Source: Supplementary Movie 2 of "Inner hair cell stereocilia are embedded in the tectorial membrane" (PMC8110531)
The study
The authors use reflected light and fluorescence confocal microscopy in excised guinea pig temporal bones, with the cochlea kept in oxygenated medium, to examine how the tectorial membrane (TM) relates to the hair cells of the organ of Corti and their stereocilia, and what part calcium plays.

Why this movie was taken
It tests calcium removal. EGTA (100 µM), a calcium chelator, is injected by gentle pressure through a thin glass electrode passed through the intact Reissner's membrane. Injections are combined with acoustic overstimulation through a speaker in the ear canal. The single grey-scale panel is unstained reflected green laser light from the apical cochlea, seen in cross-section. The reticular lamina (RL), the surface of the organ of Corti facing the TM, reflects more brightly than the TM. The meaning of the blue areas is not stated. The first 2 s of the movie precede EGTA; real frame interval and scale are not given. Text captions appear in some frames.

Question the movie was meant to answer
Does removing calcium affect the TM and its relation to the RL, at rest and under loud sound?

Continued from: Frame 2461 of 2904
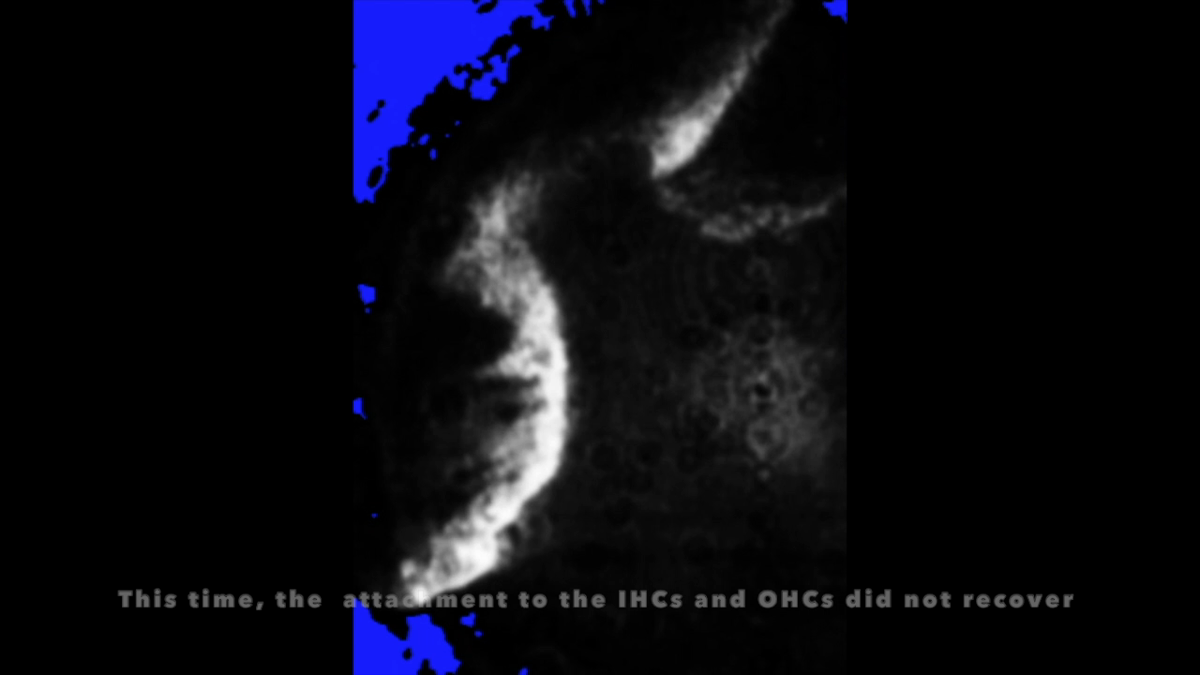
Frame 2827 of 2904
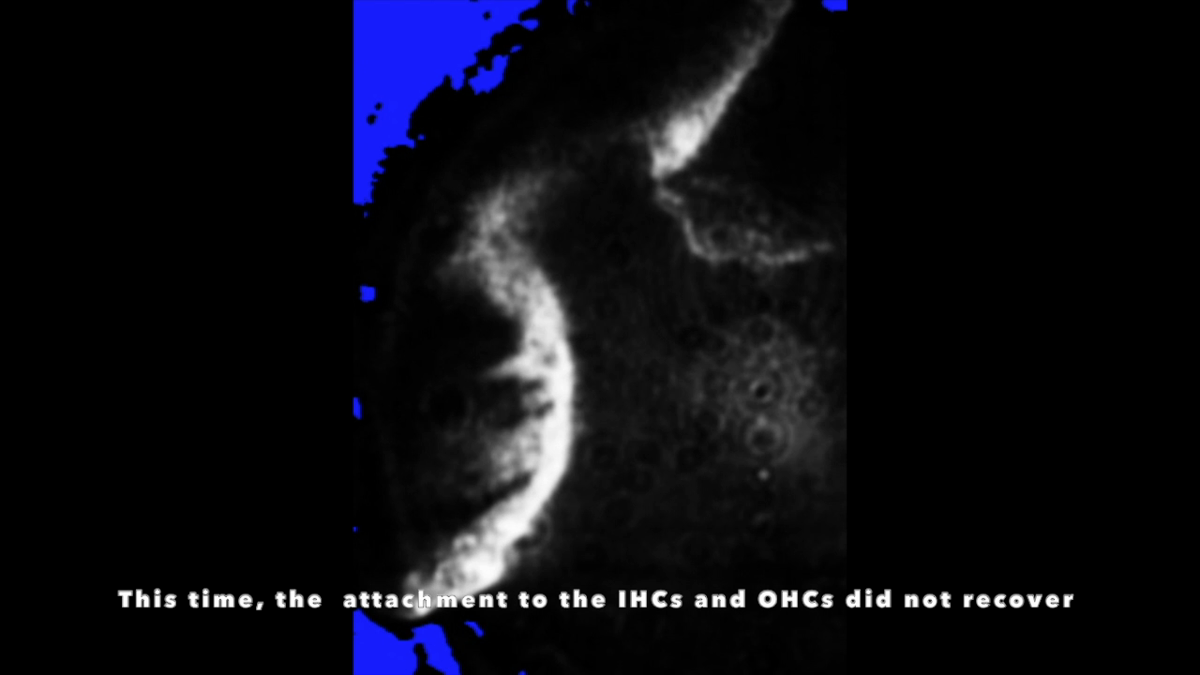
The TM partly re-forms and swings slightly back, but it does not rejoin the hair cells. From the limbal lip, its broken strand becomes a continuous, folded edge enclosing pale gel, and its free end drops back toward its original orientation. Most of this happens gradually in the first half of the interval, then nearly stops. The softened network can therefore still creep back, probably as fibre tension and some recondensation work against viscous fluid, though it may be folded out of reach.

Clear space persists along the whole RL long after the sound ended, supporting the caption's lost attachment at both inner and outer hair cells, whereas the first detachment had ended in renewed inner contact.

The organ of Corti relaxes from its contraction, also mostly early: the RL returns close to where it lay before this last sound, and the dark fluid space beneath its outer part, squeezed during the sound, partly reopens. This is the space already visible at baseline, probably the outer tunnel, rather than a new break between cells. Neither regains its baseline position or size, so some contraction seems to accumulate.

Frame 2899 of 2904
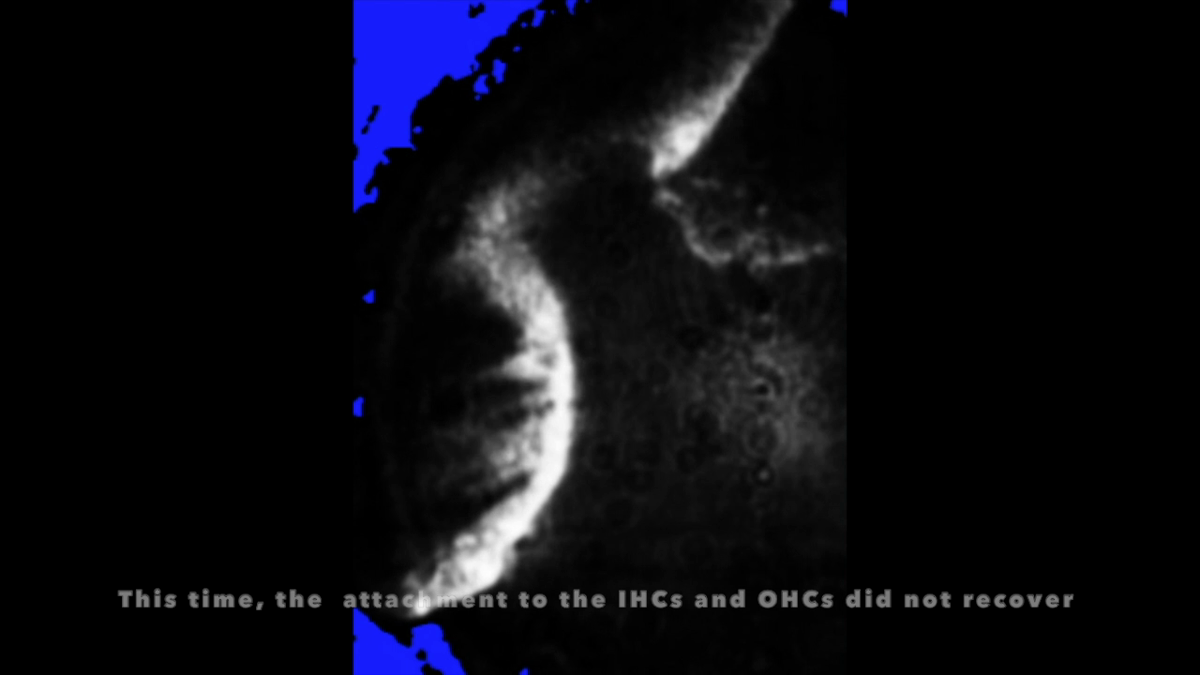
The TM has reached the end of the recording in a stable, detached state: its folded edge still hangs from the limbal lip into scala media, and neither its position nor the pale gel it encloses changes beyond flicker. Its creep back toward the hair cells has therefore stalled, with clear space along the whole RL. Fibre tension is probably spent or balanced by the fold, leaving nothing to bring the gel within reach of the stereocilia.

The RL also holds still and stays continuous, and the fluid space beneath its outer part no longer reopens. The organ of Corti has thus stopped relaxing while still somewhat contracted compared with baseline.

Across the movie, the TM's density and shape partly recovered after the earlier calcium removals, but its coupling to the hair cells did less well: apparent inner contact returned after the first loud sound and persisted after the second, outer contact did not return after either, and neither returned after the last. In the study's companion movie, loud sound without EGTA left only a brief gap that closed again, which points to calcium loss. With repeated doses and sounds in one preparation, accumulated loading still contributes an unknown share, and this movie cannot show that the separation is permanent.

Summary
The tectorial membrane (TM) is an extracellular gel anchored at the spiral limbus. It lies on the reticular lamina (RL), where relative shear normally deflects hair cell stereocilia. At rest it was a dense wedge closely apposed to the RL (frame 1). After EGTA it dimmed to about half (frame 97) and swelled (frame 463), probably as calcium-stabilised, charged matrix took up water. It then regained density but not its tapered shape (frames 829–1561). A second dose swelled it again (frame 1723), and loud sound separated it from the RL (frame 1735). It returned to apparent contact only near the inner hair cells (frame 1873). During a second sound most of it faded from view (frames 1879–1999); it then recondensed, with dim gel still spanning to the inner hair cells and an open gap over the outer hair cells (frames 2005–2149). A third dose swelled it (frames 2161–2329). The last loud sound displaced it into scala media (frames 2335–2455), where it stayed, held at the limbus, to the end (frame 2899). During the two longer sounds the organ of Corti also contracted, drawing the RL back and squeezing the fluid space beneath its outer part; it relaxed only partly (frames 1999–2149, 2455–2899). The RL remained continuous. The real time scale is not given.

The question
The movie answers this partly. At rest, EGTA repeatedly dims and swells the TM (frames 97–463, 1723, 2161–2329), and density partly returns (frames 829–1561, 2149), while its outer rim still reaches the RL after the first two doses. Under loud sound after EGTA, the TM leaves the RL: first with apparent inner hair cell contact returning (frames 1735, 1873), finally with neither contact returning (frames 2455–2899). This movie has no loud sound before EGTA, but the study's companion movie does: there the organ of Corti contracted too, the TM was pulled along with the RL, and only a brief gap opened after the sound and then closed. Removing calcium thus probably weakens the coupling, whereas the contraction does not depend on it. No vehicle injection is shown. In related guinea pig experiments endolymph injections alone did not change TM area; 100 µM EGTA did not either, and 1 mM swelled the TM in 4 of 9 preparations (PMC12569810), so swelling varies with dose or preparation. Repeated doses and sounds in one preparation leave accumulated loading and pressure as contributors. Stereociliary links and calcium itself are not visible.

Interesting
1. The swollen TM keeps a denser core inside a pale margin (frames 1723, 2329). Its core may be more tightly cross-linked, or EGTA may reach it less. I am fairly sure of the pattern, unsure of the cause. Imaging a calcium dye and labelled collagen and tectorin together during prolonged EGTA would help.

2. The TM's limbal anchor outlasts its contact with the RL, and contact returns and persists only near the inner hair cells until the last sound (frames 1873, 2149, 2899). Limbal collagen may need less calcium; elastic recoil about this hinge may favour inner contact, or inner hair cell stereocilia may be held by the TM too, as a review of recent imaging reports (PMC12399869). I am confident about the anchor, less about the inner contact. Measuring detachment force at each site, with and without EGTA, would test it.

3. The TM moved with the RL when the partition shifted before detachment (frame 1585) but barely followed afterwards (frame 2161). In the companion movie, with calcium left in place, it also followed the contracting RL. This could report coupling, although fluid drag and swelling also contribute; my confidence is moderate. Small calcium-containing pressure pulses, with stereocilia labelled, would test it.

